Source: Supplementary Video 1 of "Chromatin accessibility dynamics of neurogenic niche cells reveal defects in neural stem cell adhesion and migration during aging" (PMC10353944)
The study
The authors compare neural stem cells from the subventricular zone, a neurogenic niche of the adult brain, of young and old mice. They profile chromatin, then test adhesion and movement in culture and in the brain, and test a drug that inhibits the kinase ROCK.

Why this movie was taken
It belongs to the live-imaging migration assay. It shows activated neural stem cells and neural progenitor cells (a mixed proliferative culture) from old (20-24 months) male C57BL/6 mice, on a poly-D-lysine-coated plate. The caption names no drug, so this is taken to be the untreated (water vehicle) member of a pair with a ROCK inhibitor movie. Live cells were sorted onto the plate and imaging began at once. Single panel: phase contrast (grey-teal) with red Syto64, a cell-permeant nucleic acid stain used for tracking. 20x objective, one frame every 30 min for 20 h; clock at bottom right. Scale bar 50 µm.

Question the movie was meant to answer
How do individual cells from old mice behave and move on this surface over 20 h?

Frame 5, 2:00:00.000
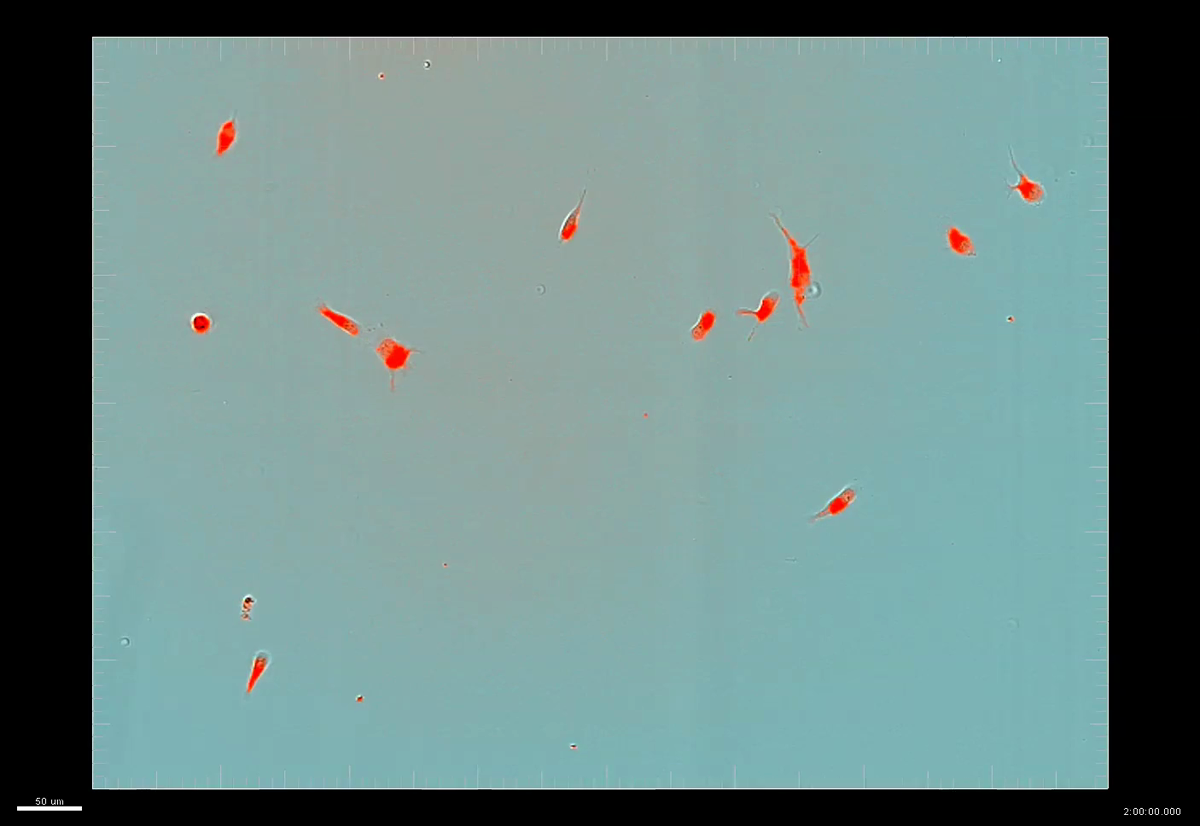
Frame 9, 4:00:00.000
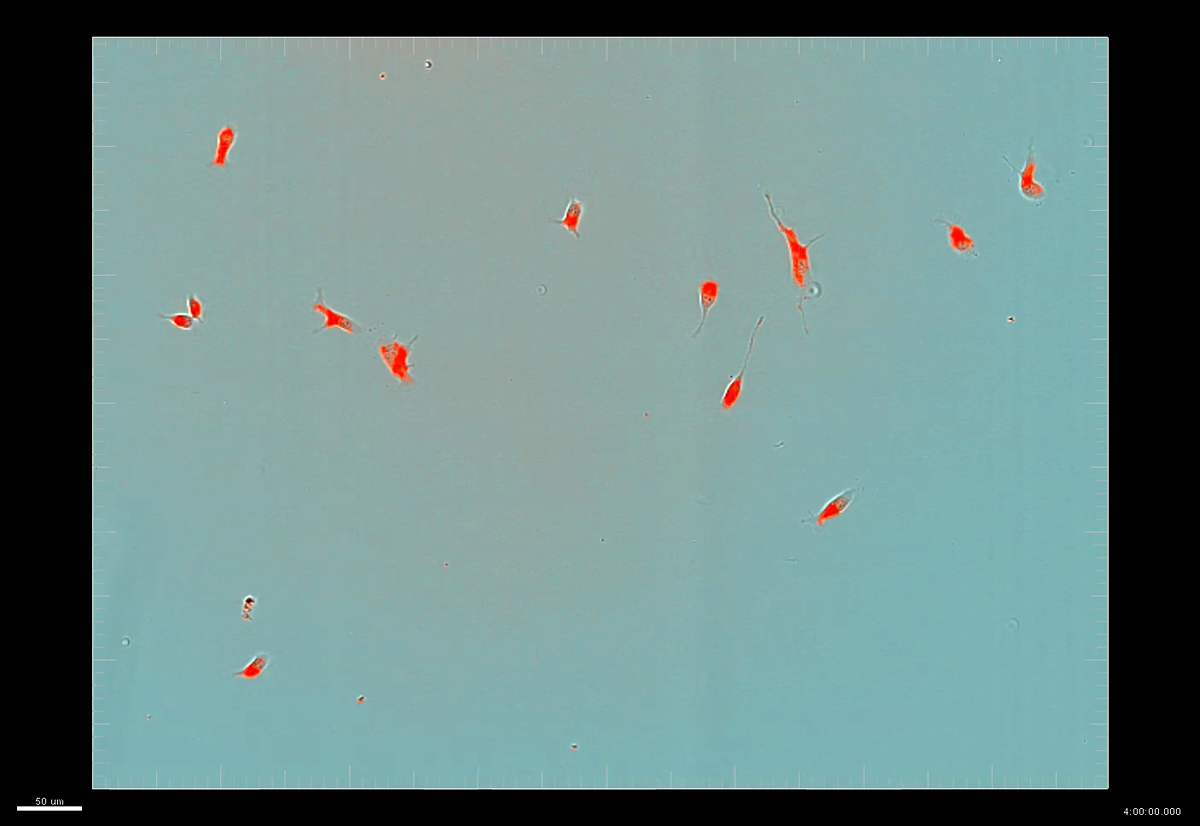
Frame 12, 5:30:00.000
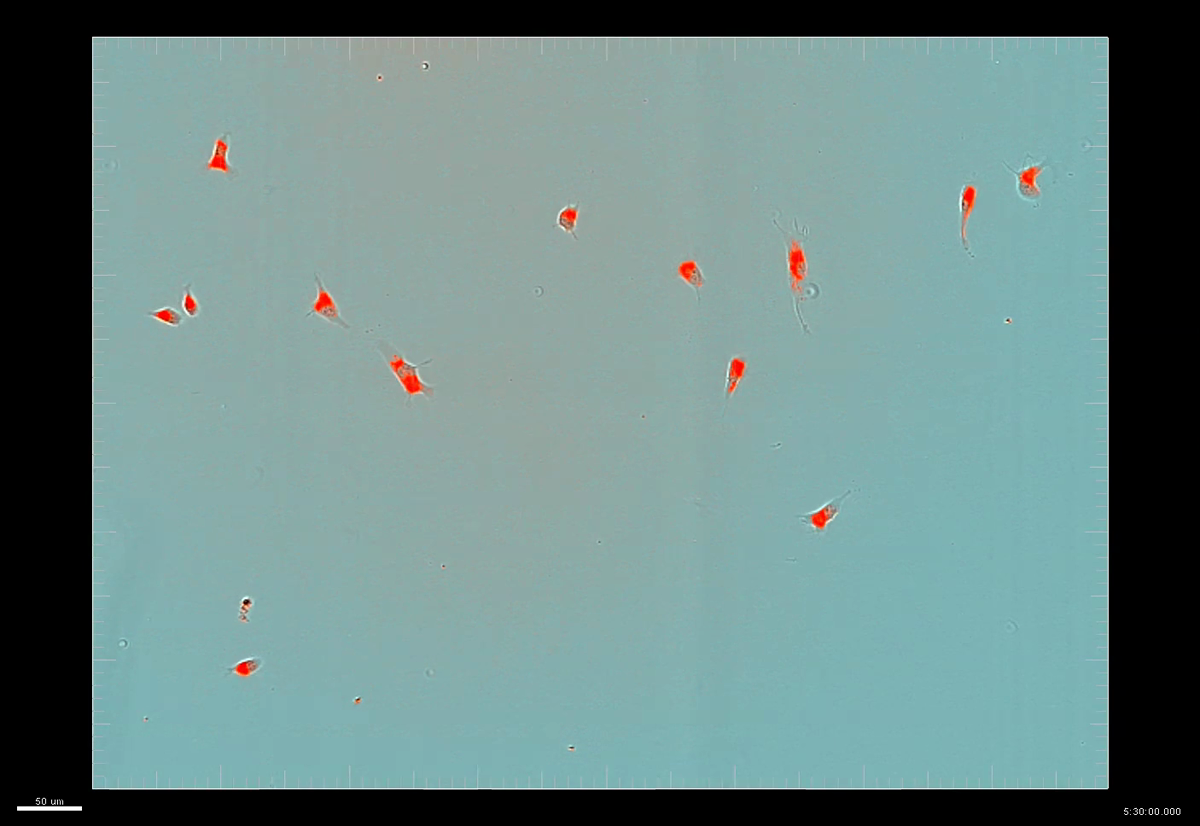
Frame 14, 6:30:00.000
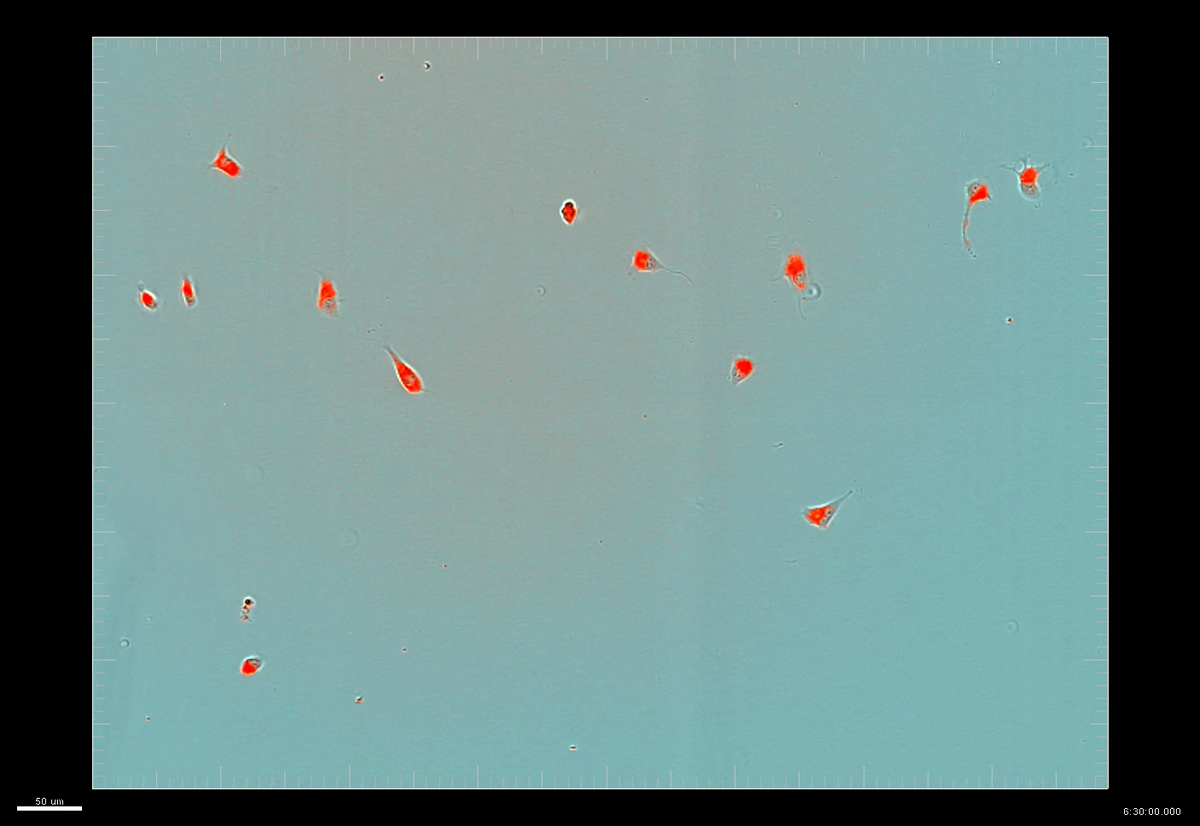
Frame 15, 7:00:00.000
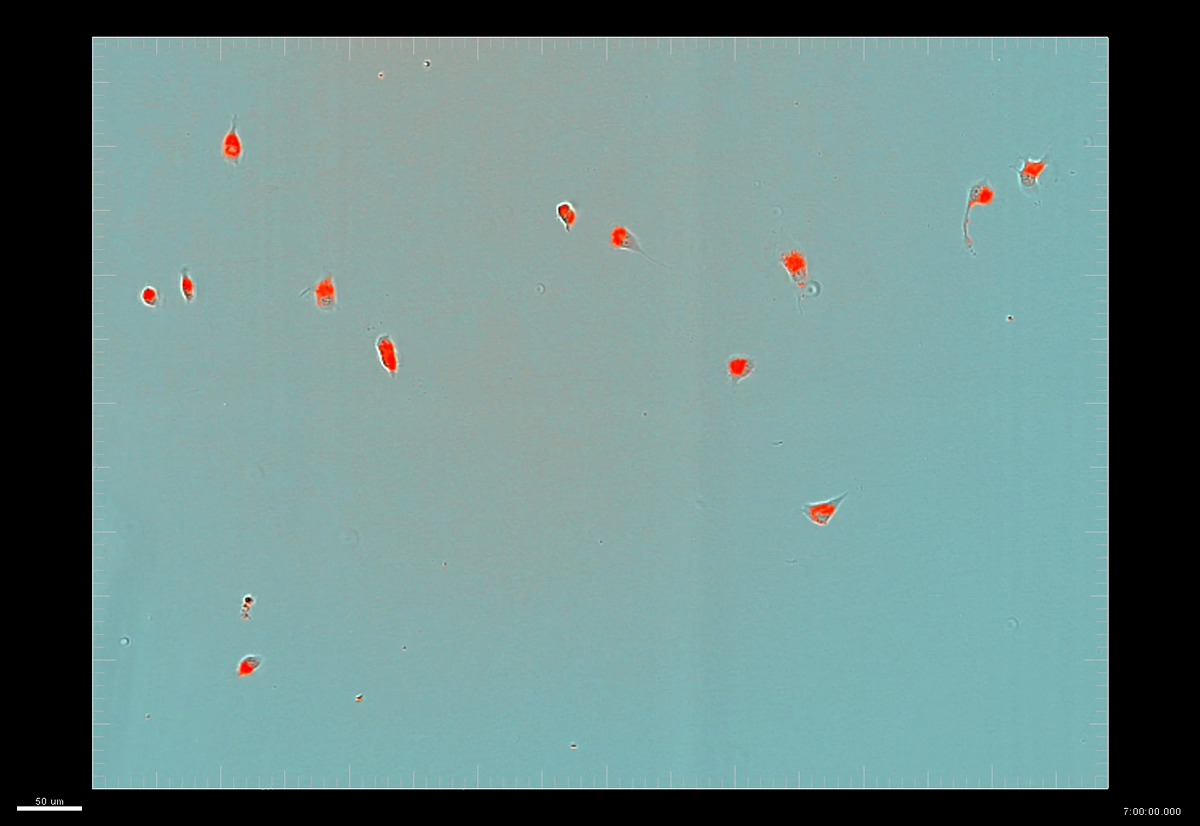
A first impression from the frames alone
Sisters often become one compact stay-behind cell and one migrant. Seen: in three of five divisions the sisters behave differently. After the first division one daughter stays compact, Syto64-bright and nearly in place for hours, while the other wanders to the field edge and back with dimmer stain. The dark-capped cell leaves a small round cell at the site and a spindle that departs. One of the sphere's daughters stays near the site while its sister crawls away. The end-to-end pair are both mobile, and the 13:00-13:30 pair both stay local. Known: subventricular progenitors can divide symmetrically or asymmetrically in fate. Inference: motility, and perhaps dye content, may differ from birth, for example through unequal inheritance of adhesion or signalling components. With five divisions, chance or local contact is also possible.

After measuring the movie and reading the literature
Sister cells differ no more than strangers
In 3 of 5 divisions of old mouse brain stem cells one sister seemed to stay and one to travel, but five pairs were no more different in movement than unrelated cells, shared their dye nearly equally, and the most dramatic traveller moved only alongside a neighbour it was touching.

What could not be tested comes first: no fate markers, no contact perturbation, and no young or second untreated movie. Everything below concerns five divisions in one field.

When a stem cell divides, does one daughter inherit a tendency to stay and the other to leave? The five divisions are real, and 3 of 5 pairs look unequal at some stage. Over the whole window only 2 of 5 keep that order in net displacement.

In the left pair the supposed wanderer is faster on average (11.1 vs 6.5 um/h) but ends closer to its start (39 vs 54 um), and the speed order later reverses. Its dimmer stain is mainly geometry: the compact sister concentrates dye and early frames saturate. In frames 33-40 their integrated dye differs by at most 0.10 log2 units, and across pairs sisters mostly differ by less than 0.35, against medians of 0.68-1.09 for unrelated cells.

The sphere's daughters sit together for about 2.5 hours before one leaves; the one that stays later moves as fast. Nothing visible explains when they part.

The dark-capped cell gives the one extreme pair, 34 against 195 um net, beyond all 26 unrelated pairs. Its travelling daughter joins a passing unrelated cell and moves parallel to it through frame 38 (cosine 0.92-1.00). After they part it moves 11 um the opposite way while the partner covers 30 um. The coupling is seen; that it causes the travel is inferred.

The other pairs match in speed (20.7 vs 23.4; 5.5 vs 4.9 um/h).

The first reader said that sisters differing no more than unrelated cells would refute the idea. Against an unrelated-only null, mean speed ratio is 0.62 log2 units versus 0.96 (P = 0.875), and net displacement 0.85 versus 1.10 (P = 0.742). Two results lean the other way without significance: net displacement in the first 5 hours (1.89 vs 1.34, P = 0.118; 0.063 without the left pair) and maximum distance (0.98 vs 0.90). Power is low: a consistent two-fold speed difference would be missed.

In the ROCK-inhibitor movie both daughters of the single clear division travel. A touching pair there splits into stay and leave, parentage unknown.

The paper pools velocities and plots broad single-cell spread, without sister analysis. Asymmetric divisions in this lineage are known, as are sisters with different migratory roles and contact-dependent followers in neural crest.

Verdict: a partial visual contrast in 3 of 5 pairs; a birth-set difference in motility or dye is not supported, though not excluded for a minority.

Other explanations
1. Difference set at birth (unequal inheritance), about 12%. For: stay/go look in 3 of 5 pairs; early net contrast above random on average, P = 0.118. Against: order reverses in P1 and P3, P3 differs only after about 2.5 h, P5 matches, late dye equal in 5 of 5. Equal nucleic-acid dye does not exclude unequal adhesion or signalling proteins.
2. Neuroblast versus progenitor sisters, about 5%. For: motile neuroblasts and asymmetric divisions are known in adult lineages. Against: about 1% or fewer DCX-positive cells in the authors' cultures (Extended Data Fig. 10b). No marker in the movie.
3. Display artefact: explains the dye part (saturation, compactness), not the movement (debris 1.1 um/h).
4. Sisters more alike than strangers, about 8%: speed ratio is lower than random but not significantly (P random <= observed 0.125).

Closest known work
Nearest opened: PMC9013340 (passages): SEZ cells on poly-D-lysine, lineage trees with symmetric and asymmetric divisions, largely synchronous daughters, neuroblast tracks. Same: cell type, coating, divisions and motility. Differs: no growth factors, no old cells; passages read show no within-pair speed test.
PMC4779908 (passages): review of adult stem cell live imaging; asymmetric divisions seen directly, neuroblasts highly motile. Differs: asymmetry of lineage, not sister speed.
PMC9214262 (passages): zebrafish trunk neural crest leaders divide into sisters with leader and follower roles; followers need cell contact to migrate. Same idea as both rivals here; differs in organism, tissue and in showing unequal daughter size.
PMC2780296 (abstract only): adult SVZ stem and progenitor cells sessile in slices.
Left as new: only one uncontrolled P2 event and an inconclusive five-pair comparison.

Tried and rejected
Automatic linking swapped cells at contacts, so those segments were re-read by eye. The a check null included true sisters and was replaced by an unrelated-only null with leave-one-pair-out. Leave-one-out: no P below 0.05 for excess sister difference; dropping P2 gives whole-window net displacement more alike than random (P random <= observed 0.034, uncorrected, not claimed). Stage drift rejected (debris). An apparent extra division at frames 38-41 was two existing cells meeting. P3's dumbbell at frame 16, then one sphere at 17-18, was noted but not pursued.

